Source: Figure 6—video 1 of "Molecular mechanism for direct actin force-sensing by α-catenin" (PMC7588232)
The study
The authors use purified proteins, with no cells, to ask whether mechanical force on actin filaments affects binding by the adhesion proteins α-catenin and vinculin, and which parts of these proteins matter.

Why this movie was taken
It tests a shortened human αE-catenin actin-binding domain (ABDΔC, residues 664-871, lacking the last 35 residues, 872-906). Two-colour TIRF movies; left, actin filaments (rhodamine); right, ABDΔC (Halo-tag with JF-646 dye, 2 µM in solution). Filaments lie on glass coated with myosin V and myosin VI, motors that move in opposite directions along actin. Top row, no ATP: motors are locked and hold the filaments. Bottom row, 100 µM ATP: motors are active and can pull on the filaments. In this assay the two conditions are recorded one after the other in the same chamber. Images every 2 s according to the methods; the printed clock runs 0 to 100 s. Scale bar 20 µm.

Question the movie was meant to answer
How does the truncated domain's signal on actin filaments compare without and with ATP?

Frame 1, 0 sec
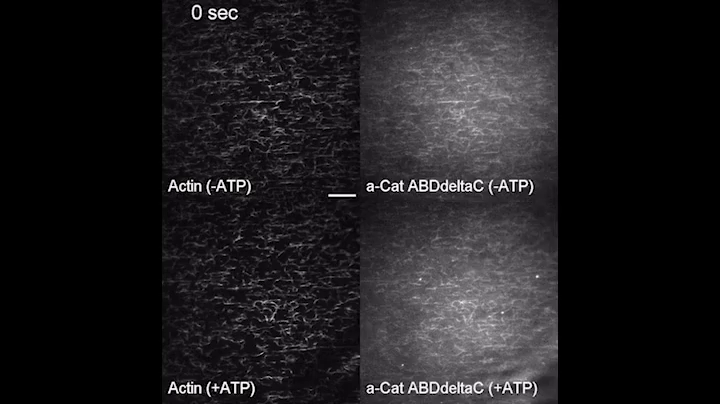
Α-Catenin links the cadherin-catenin complex to F-actin at cell-cell adhesions, and optical-trap work shows that load strengthens this link. Here the linkage is reduced to purified actin, motors and an α-catenin actin-binding domain lacking its last 35 residues. Without ATP, myosin V and VI should hold filaments in rigor. With ATP, myosin V walks toward barbed ends and VI toward pointed ends, so a filament gripped by both can be pulled taut as well as slid. The test is whether ABDΔC binding changes when the motors pull, and so whether the missing tail matters for force sensing.

At the start, ABDΔC already decorates actin in both conditions: its signal repeats the filament pattern, including the long straight filaments without ATP and the looped cluster with ATP. Motor activity is therefore not required for this construct to bind. Decoration looks similar with and without ATP, though faint over a haze that probably comes mostly from the 2 µM unbound protein, with uneven illumination making brightness hard to compare by eye. The few compact spots with ATP are probably aggregates. Many filaments are bent, so not all are under tension, and one frame cannot show whether the motors are moving them.

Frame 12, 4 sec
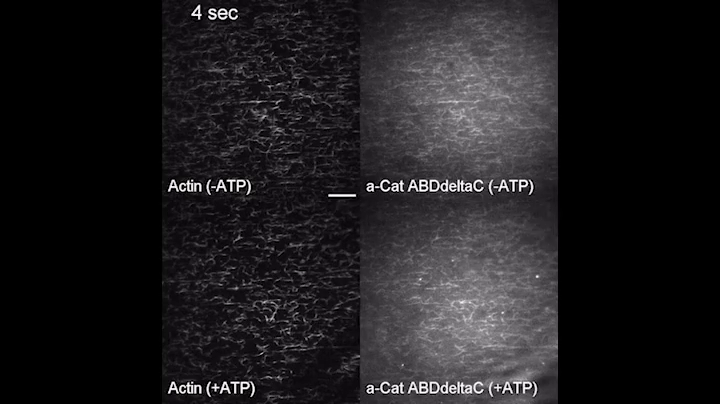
With ATP, the filaments are held nearly in place rather than carried across the glass. The looped cluster keeps its position and shape over 4 s, although a freely walking myosin V moves at about 0.5 µm/s at saturating ATP (PMC7211485) and could cover a micrometre or more. Opposing pulls from myosin V and VI, or some motors acting as anchors, could explain this. In the study's companion recording with myosin V alone, most filaments also stay put with ATP, so stillness by itself does not show that the two motors are balancing. A stalled filament may still carry load, but this movie does not measure tension. Without ATP the network is also unchanged, as expected for rigor attachment.

ABDΔC remains on actin in both conditions. Its filament pattern stands out 2-3% more from the haze than at the start, by about the same amount with and without ATP, so the change is probably in the image rather than a response to motors. No force-dependent change in binding is visible so far; bound and free molecules may be exchanging, but that cannot be seen here.

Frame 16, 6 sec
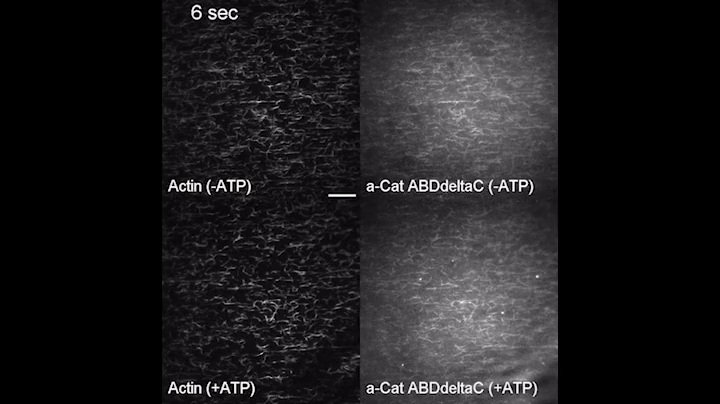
ABDΔC stays bound to actin with and without active motors, and neither condition gains or loses binding over these 2 s. With ATP, its signal still follows the looped cluster and the long filament below it, and the filaments stand out from the haze as much as they did at 4 s. The slight gain in contrast over the first seconds has therefore not grown, which argues against progressive recruitment of the domain by force.

The actin itself barely moves: with ATP the loops keep their shape and place, so the motors produce no obvious sliding. Balanced pulling or anchoring both remain possible, and a slow change in tension would not show here. Without ATP, the rigor-held network and its decoration are also essentially unchanged. So far ABDΔC behaves as if its occupancy on actin is near steady state and largely indifferent to ATP, though a modest difference would need intensity measurements normalised to actin.

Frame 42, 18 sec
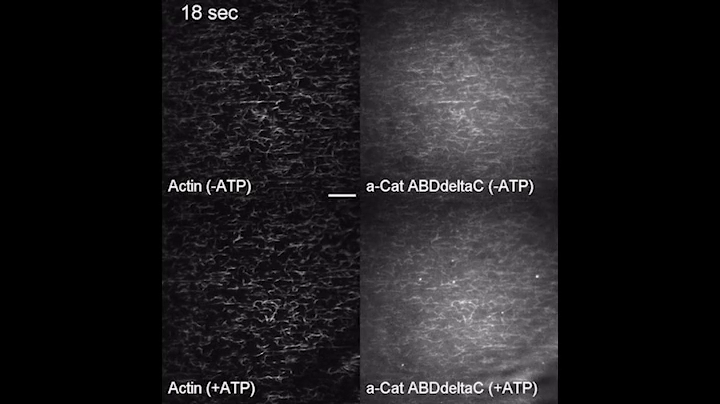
ABDΔC occupancy on actin stays near steady state in both conditions: over these 12 s its signal keeps tracing the same filaments, with no sustained gain in the ATP condition. Because ATP was probably already present when that recording began, a fast binding response could have finished before the first frame. The comparison between conditions therefore says more than the flat time course, and by eye it still shows no clear enhancement with ATP.

With ATP the loops keep their place and shape, which fits opposing motors or anchored filaments but does not prove tension. Rigor attachment is not perfect either: without ATP, one bent filament end shifts between 14 and 18 s, and ABDΔC moves with it, so the domain follows the actin rather than staying behind on the glass.

With ATP, a compact ABDΔC spot flashes at 12 s and is gone by 14 s, when another appears about 16 µm away, above the loops, and stays. Such abrupt arrivals, with no matching actin change, suggest aggregates landing from solution rather than force-driven recruitment along a filament.

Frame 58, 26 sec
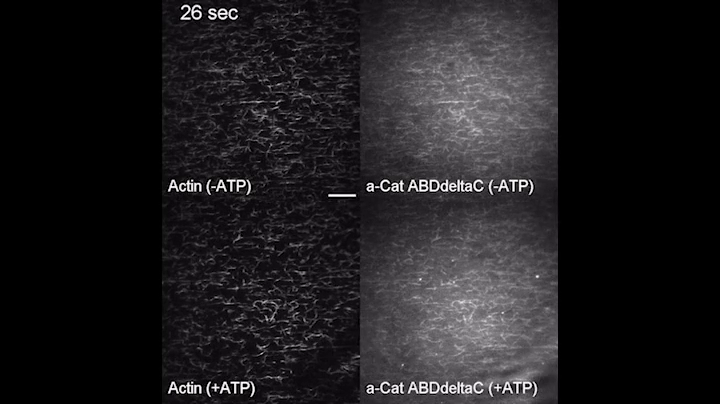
ABDΔC occupancy on actin stays steady through these 8 s in both conditions, with no visible gain while the motors have ATP. Its signal follows the same loops and straight filaments, and the actin beneath keeps its shape and place, so neither a binding response nor sliding is developing.

This flat signal does not by itself mean the domain is blind to force. If 2 µM already fills most of its sites, or if the held filaments bear little load, a force effect would have little room to appear. A matched movie of the full-length domain would help separate these possibilities from loss of the tail.

With ATP, a compact ABDΔC spot on a filament just above the loops dims unevenly by 26 s, while a spot farther out stays bright. That fits a loosely attached or bleaching aggregate, and gives no sign of binding spreading along the filament.

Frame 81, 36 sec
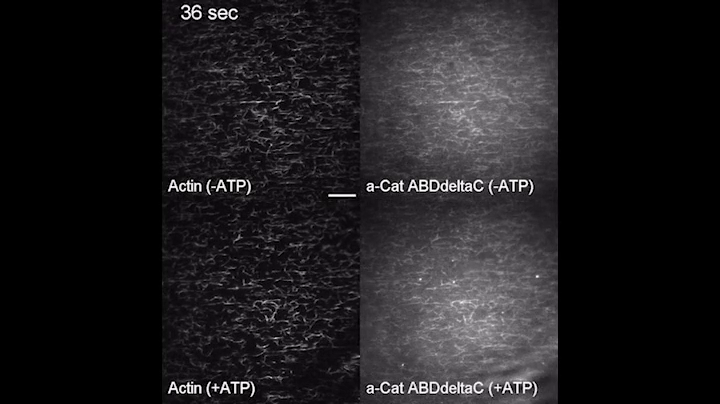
ABDΔC occupancy on actin shows no sustained overall change over these 10 s. With ATP the looped cluster keeps its shape and place, but the actin is not frozen everywhere. About 20 µm from the loops, a short stretch of actin brightens abruptly at 34 s and stays bright, as if a neighbouring filament had dropped onto it, and ABDΔC rises there too. More actin offers more sites, so this local gain needs no stronger binding. Without ATP, a filament junction loses one link between 32 and 38 s and ABDΔC is lost with it, so local rearrangement does not require active motors. Decoration without ATP is 1-2% softer at 36 s than in the preceding images, too small and brief to read as unbinding.

With ATP, the compact ABDΔC spot just above the loops, dim at 26 s, is bright again by 36 s, so permanent bleaching or loss looks unlikely. An aggregate wobbling in the thin TIRF field, or dye blinking, fits better. The spot stays compact and does not spread along the filament, so it gives no evidence of cooperative or force-driven recruitment.

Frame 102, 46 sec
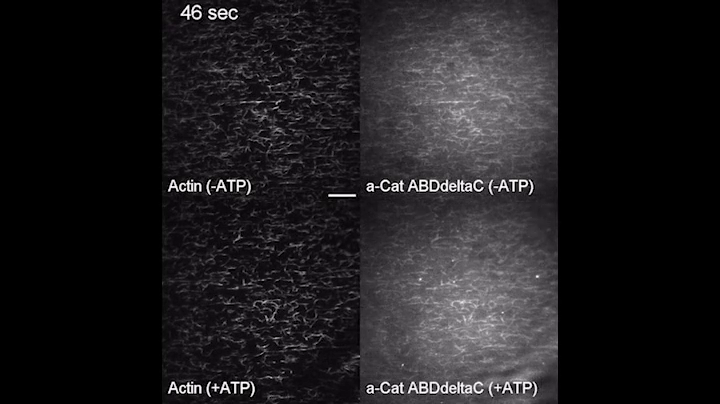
ABDΔC occupancy on actin remains steady overall with and without ATP over these 10 s, and the loops stay in place. With ATP, a curved filament about 40 µm from the loops changes abruptly between 44 and 46 s: its bright arch is lost from the actin, leaving a dimmer, wavy strand, and ABDΔC there dims and reshapes with it. A filament breaking under motor pull or one strand of an overlapping pair letting go would both fit. The domain follows the actin, and no extra binding appears at the site. Without ATP, the dip in decoration at 36 s is already gone in the next image.

One possible reason for similar decoration in both conditions is that the missing tail restrains binding to relaxed actin. In solution, however, removing residues 873-906 from a related construct weakened binding, from a Kd of 2 to 5 µM (PMC7588230), so simple inhibition by the tail is not established. Near-saturation at 2 µM also looks unlikely, as the intact domain has a Kd of about 8.5 µM there. Low tension would still fit.

With ATP, the spot above the loops is somewhat dimmer than at 36 s and another to the right of the loops flickers, as expected for aggregates rather than a filament-wide response.

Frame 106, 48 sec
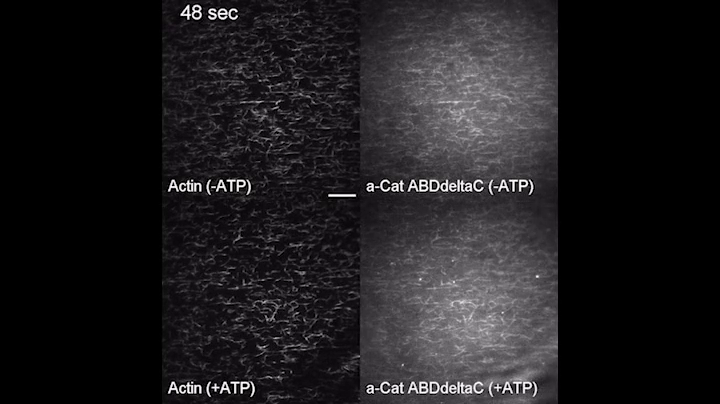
ABDΔC occupancy on actin does not measurably change over these 2 s, with or without active motors. With ATP, its signal still outlines the loops and the straight filaments around them, and the loops have not moved, so the motors produce neither visible sliding of the cluster nor a new binding response. Without ATP, the rigor-held actin and its decoration are also unchanged within about 1%.

With ATP, a new compact ABDΔC spot appears at the side of the field at 48 s, away from the loops, while the spot just above the loops keeps about the brightness it had at 46 s. Neither spreads along a filament, which fits aggregates landing on or sitting at the surface rather than force-driven recruitment. About halfway through, the steady signal argues against a slow build-up of binding under motor activity, but cannot exclude a small constant difference between conditions.

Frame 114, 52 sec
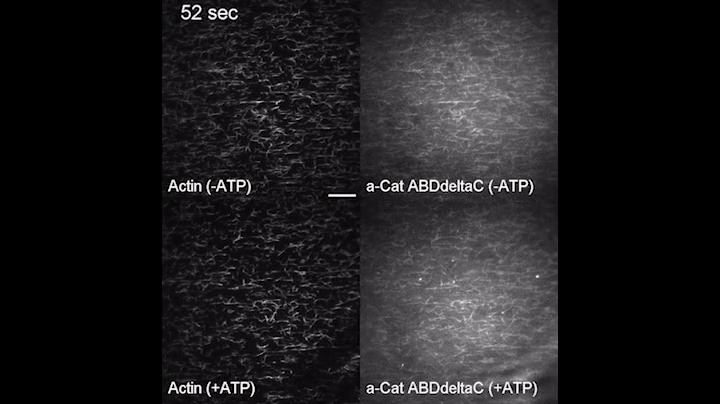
ABDΔC occupancy on actin does not visibly change over these 4 s, with or without ATP. With active motors its signal still outlines the loops and nearby straight filaments as strongly as at 48 s. Without ATP the network keeps its decoration, but at 50 s one bent filament loses an arm and the domain's signal there goes with it. Filament ends can therefore come loose even when the motors should be locked, so such local changes are not by themselves a sign of motor pulling.

The looped actin again shows no net sliding with ATP. The compact ABDΔC spot just above the loops stays at the same point, within a fraction of a micrometre. It would report sliding along a filament only if it sat on actin, and like the other fixed spots it may be stuck to glass. The faint spot that arrived at the side of the field at 48 s has gone, which fits a brief visitor from solution. The spots that stay do not spread, so there is still no sign that bound ABDΔC recruits more along the filament.

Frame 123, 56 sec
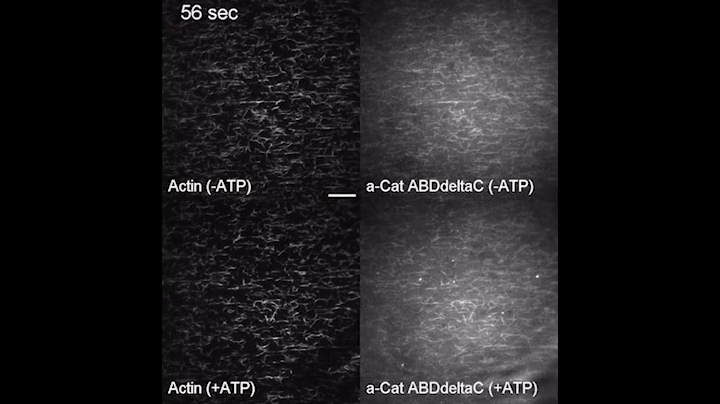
ABDΔC occupancy on actin holds steady overall across these 4 s in both conditions. With ATP, most filaments keep their place, but far from the loops a small curved filament rearranges between 54 and 56 s: its bright crossing stretch disappears from the actin and leaves a hook. This is a local change of the kind expected if a filament breaks, slips from a motor or lifts from the surface, and it draws no extra ABDΔC to the site.

The spot right of the loops dims by about a third at 54 s and returns at 56 s while the neighbouring filaments keep their decoration. This is aggregate or dye flicker, not binding and release along actin.

The loops and hooked filaments are still as curved as at the start, so the motors have not pulled them straight end to end. Any load is probably confined to short stretches between neighbouring motors, too small to resolve here. Steady decoration therefore cannot yet be read as insensitivity to a known tension.

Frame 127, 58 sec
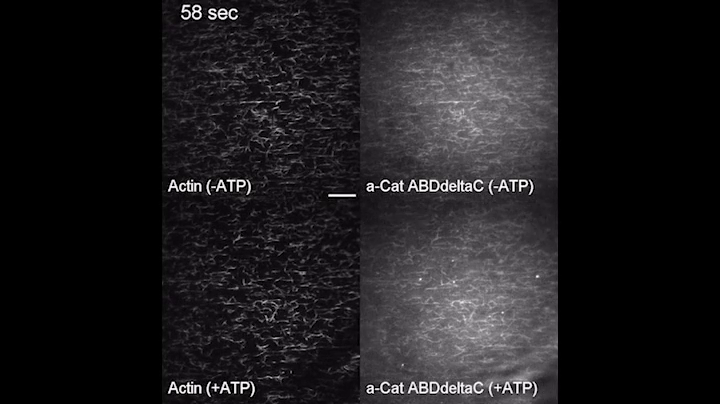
ABDΔC occupancy on actin shows no real change over these 2 s, with or without ATP. With active motors, the domain still outlines the loops and the neighbouring filaments, whose curvature and position are unchanged. Its filament pattern stands out from the haze by 1-2% more than at 56 s, no more than in earlier fluctuations, so loading of particular filaments is an unlikely cause.

Without ATP, the rigor-held filaments keep their decoration and no compact ABDΔC spot stands out from them. With ATP, the bright spots stay put. That spots of this kind are seen only in the ATP recording does not make them a force response, because they sit at fixed points, were mostly there from the start and do not spread along actin; that recording may simply contain more aggregates. The decoration along filaments remains the relevant readout, and it still shows no clear gain with ATP.

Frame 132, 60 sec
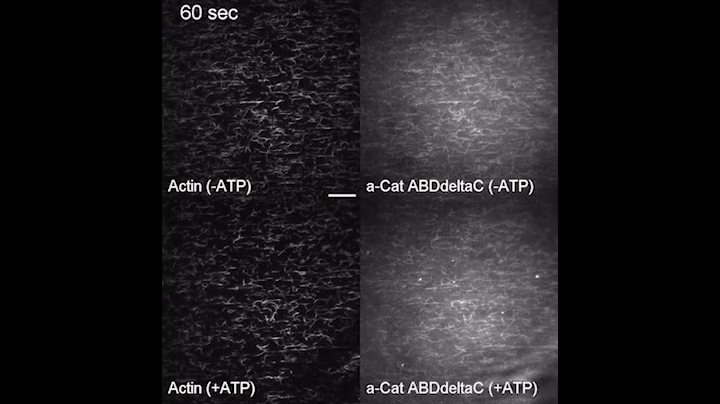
ABDΔC occupancy on actin does not visibly change over these 2 s, with or without ATP. The domain still traces the rigor-held network and, with active motors, the loops and nearby straight filaments. Its contrast shifts by about 1%, slightly down with ATP and slightly up without, which is within the earlier fluctuations, while the actin keeps its shape and place. The signal also shows no obvious preference for curved or straight stretches beyond the pattern of the actin itself. That fits binding spread broadly along filaments rather than concentrated on a few loaded segments, although the haze could hide small differences.

With ATP, another faint compact spot appears at the side of the field, away from the loops, and the brighter spots stay put without spreading along filaments. Its arrival in a single image, with no matching actin change, again fits an aggregate reaching the surface from solution.

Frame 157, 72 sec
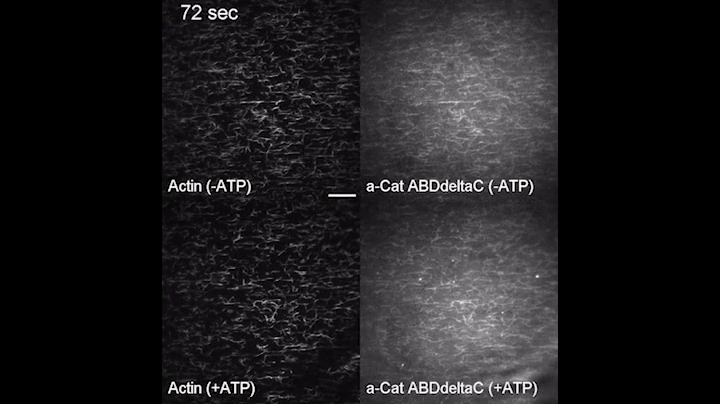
ABDΔC occupancy on actin remains at its plateau over these 12 s. The domain keeps outlining the same rigor-held filaments without ATP and the same loops and straight filaments with it. With active motors the actin does change locally: at about 72 s a filament some 35 µm from the loops loses a short side arm, and ABDΔC goes from that arm too. Actin signal along filaments with ATP has also begun to fall, by about 3%, while the domain's does not. Some bleaching of the actin dye, filaments lifting slightly, or a focus shift could explain this, and none amounts to recruitment.

One further possibility is that the domain affects the motors. α-Catenin and myosin VI both contact the same residue of actin, E334 (PMC7588230, PMC5762158), so dense ABDΔC could limit how many heads grip a filament and pull it. That is a guess, and would need motility and load measured with and without ABDΔC.

With ATP, the faint spot at the side of the field is gone by 72 s, which fits a brief visitor, while the brighter aggregates remain fixed.

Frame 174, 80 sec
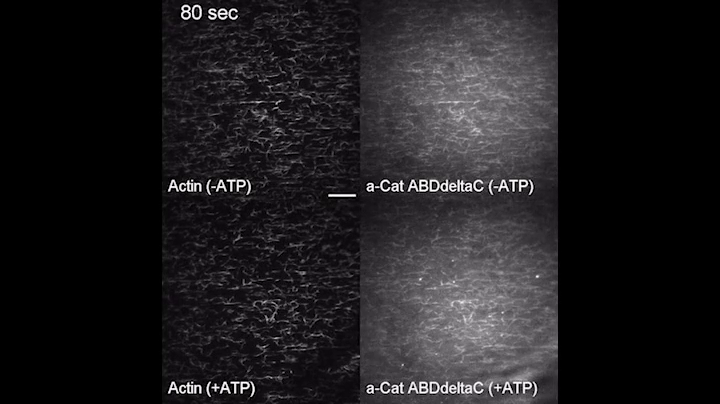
ABDΔC occupancy on actin shows no sustained change over these 8 s in either condition. With active motors, the domain still outlines the same loops and neighbouring filaments, and the loops neither slide nor straighten. Elsewhere a short piece of filament disappears at about 76 s, with the domain's signal there, and actin signal along filaments is about 3% lower by 80 s than at 72 s while ABDΔC overall holds. A rise in ABDΔC per actin here would thus come from weaker actin signal, not from more domain binding. Exhaustion of ATP is an unlikely reason for the quiet filaments, because a thin layer of surface motors would probably use little of a 100 µM pool in this time.

The filament patterns differ between the two conditions, so the movie does not follow one filament before and after ATP. Filaments with ATP also look somewhat sparser, so total ABDΔC signal could differ without a change in affinity. The fair comparison is ABDΔC signal per actin, and it still shows no clear gain with ATP. The compact aggregates stay fixed without spreading.

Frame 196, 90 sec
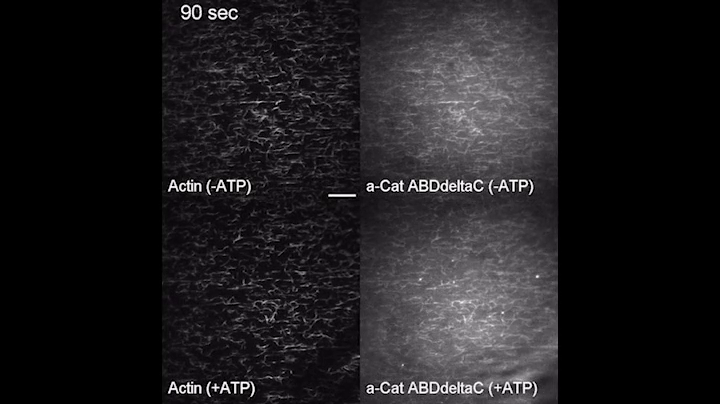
ABDΔC occupancy on actin is still at its plateau after these 10 s, with and without ATP. The domain keeps outlining the same loops and neighbouring filaments under active motors, and the loops neither slide nor straighten. Without ATP, decoration on the rigor-held network is the same as at 80 s.

The construct still contains the N-terminal helices of the actin-binding domain, residues 664 onward. Other work assigns two separate force responses to this domain: release of these helices when α-catenin itself is pulled, and a gain in binding when load runs along the actin filament, which needs residues 872-906 (PMC11827635). Here the motors pull only on actin, so the second response is the one under test, and a flat signal is what losing it would predict. The helices may be intact and simply not be pulled. The reading still depends on the motors loading the filaments as much as in the full-length experiment.

With ATP, the compact spot right of the loops brightens by 90 s without spreading, the same aggregate flicker as before.

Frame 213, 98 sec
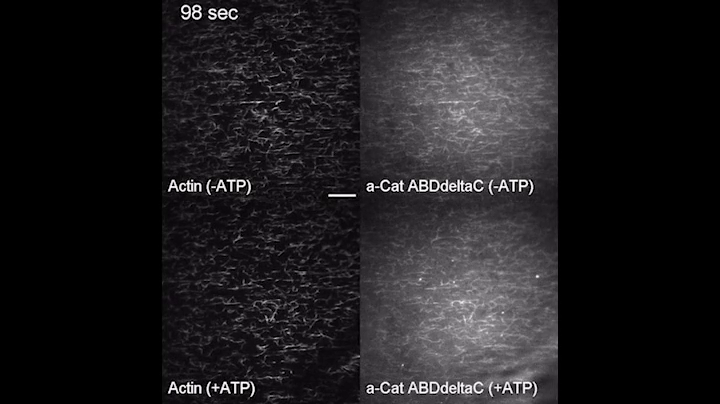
ABDΔC ends the recording as it began, bound along actin whether or not the motors have ATP, with no net change over these 8 s. With active motors it still outlines the loops and neighbouring filaments, which keep their curvature and place. Without ATP it follows the rigor-held network, with only small fluctuations in contrast. The spot right of the loops flickers again without spreading.

The answer to the question is that the truncated domain's signal on actin is similar in both conditions: averaged over the recording, ABDΔC per actin with ATP is within about 5% of that without. In the study's companion recording of the full-length domain, the same ratio is about 2.7 times higher with ATP. Losing residues 872-906 therefore leaves actin binding intact and removes the large gain, if each recording displays its two conditions alike. The idea that the tail restrains binding on relaxed actin fits both recordings, but neither measures affinity. Repeating the assay at lower ABDΔC concentrations would test whether partial saturation hides a small effect, and measuring motor load would test whether the filaments were under comparable tension.

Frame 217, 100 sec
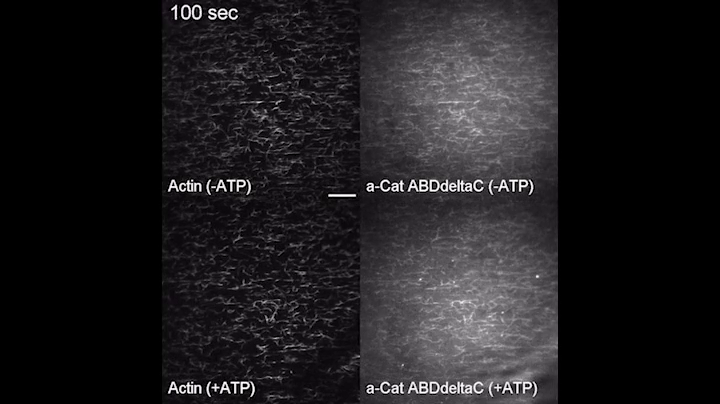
ABDΔC occupancy on actin does not visibly change over these last 2 s, with or without ATP. With active motors, the domain's signal on the loops and nearby filaments keeps its contrast within 1%, and the actin beneath keeps its shape and place. The compact aggregates, including the one above the loops, are all still there.

Over the full 100 s, ABDΔC decoration neither builds up nor steadily decays by more than a few percent in either condition. That fits a binding equilibrium, probably kept up by exchange with the 2 µM pool, though slow exchange with little bleaching would look the same. With ATP, ABDΔC per actin ends about 10% higher than it began, but much of that comes from a fall in actin signal after about 60 s. Compared with the 2.7-fold gain in the companion recording of the full-length domain, this truncated domain shows no clear force-enhanced binding here. That points to the missing tail, provided motor load was comparable in the two experiments.

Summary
Α-Catenin couples cadherin adhesions to F-actin. In this reconstitution, its actin-binding domain without the last 35 residues (ABDΔC) meets filaments held by myosin V and VI. Without ATP the motors should lock in rigor; with ATP their opposing steps could load a filament without carrying it away.

At 0 s ABDΔC already decorates actin in both conditions, so motor activity is not needed for binding. From 0 to 100 s its signal keeps following the same filaments, with fluctuations of only a few percent. With ATP, the looped cluster and most filaments keep their place and curvature, but local actin changes occur: a stretch brightens at 34 s, an arch is lost at 46 s, and a side arm is lost at about 72 s. ABDΔC changes with the actin at each of these. Fewer such changes occur without ATP. Actin signal with ATP falls several percent after about 60 s while ABDΔC holds. A few compact ABDΔC spots, probably aggregates, are seen with ATP; one above the loops appears at 14 s, and others visit briefly at 12, 48 and 60 s. None spreads along actin. Binding therefore looks near steady state, probably maintained by exchange with the 2 µM pool.

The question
The truncated domain's signal on actin is similar without and with ATP: averaged over the movie, ABDΔC per actin with ATP is within about 5% of that without. Frames at 0, 26, 52, 72 and 100 s all show decoration following actin in both conditions. The full-length domain in the companion recording gains about 2.7-fold with ATP by the same measure, so the large ATP-dependent gain is absent here. This agrees with later work stating that residues 872-906 are required when load runs along the filament (PMC11827635). The movie answers the question well for a large effect. Haze, display scaling and different filament patterns could hide a small one, and the movie does not show how much load the filaments carry.

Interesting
1. With ATP, most filaments stay curved and nearly fixed, with roughly twice as many abrupt local actin changes as without ATP. The full-length recording shows several times more with ATP. Motors here may pull less, be hindered by bound ABDΔC, or be better balanced. The difference is fairly certain; the cause is not. Filaments also mostly stay put in the companion recording with myosin V alone, so stillness is not proof of a tug-of-war. Measure load and motility with and without ABDΔC.

2. ABDΔC binds relaxed actin well, whereas the full-length domain decorates it weakly without ATP in its own recording. The tail may restrain binding until load acts, but in solution removing residues 873-906 from a related construct weakened binding from a Kd of 2 to 5 µM (PMC7588230). Confidence is low, as concentration and display may differ between recordings. Compare both constructs across a concentration series in one chamber, with and without ATP.

3. The spots above and right of the loops flicker in place while nearby decoration persists. They could be aggregates wobbling in the TIRF field or blinking dye; small clusters on actin are possible. The flicker is fairly certain, its origin is not. Test centrifuged protein, actin-free glass, another dye and single-molecule step counting.

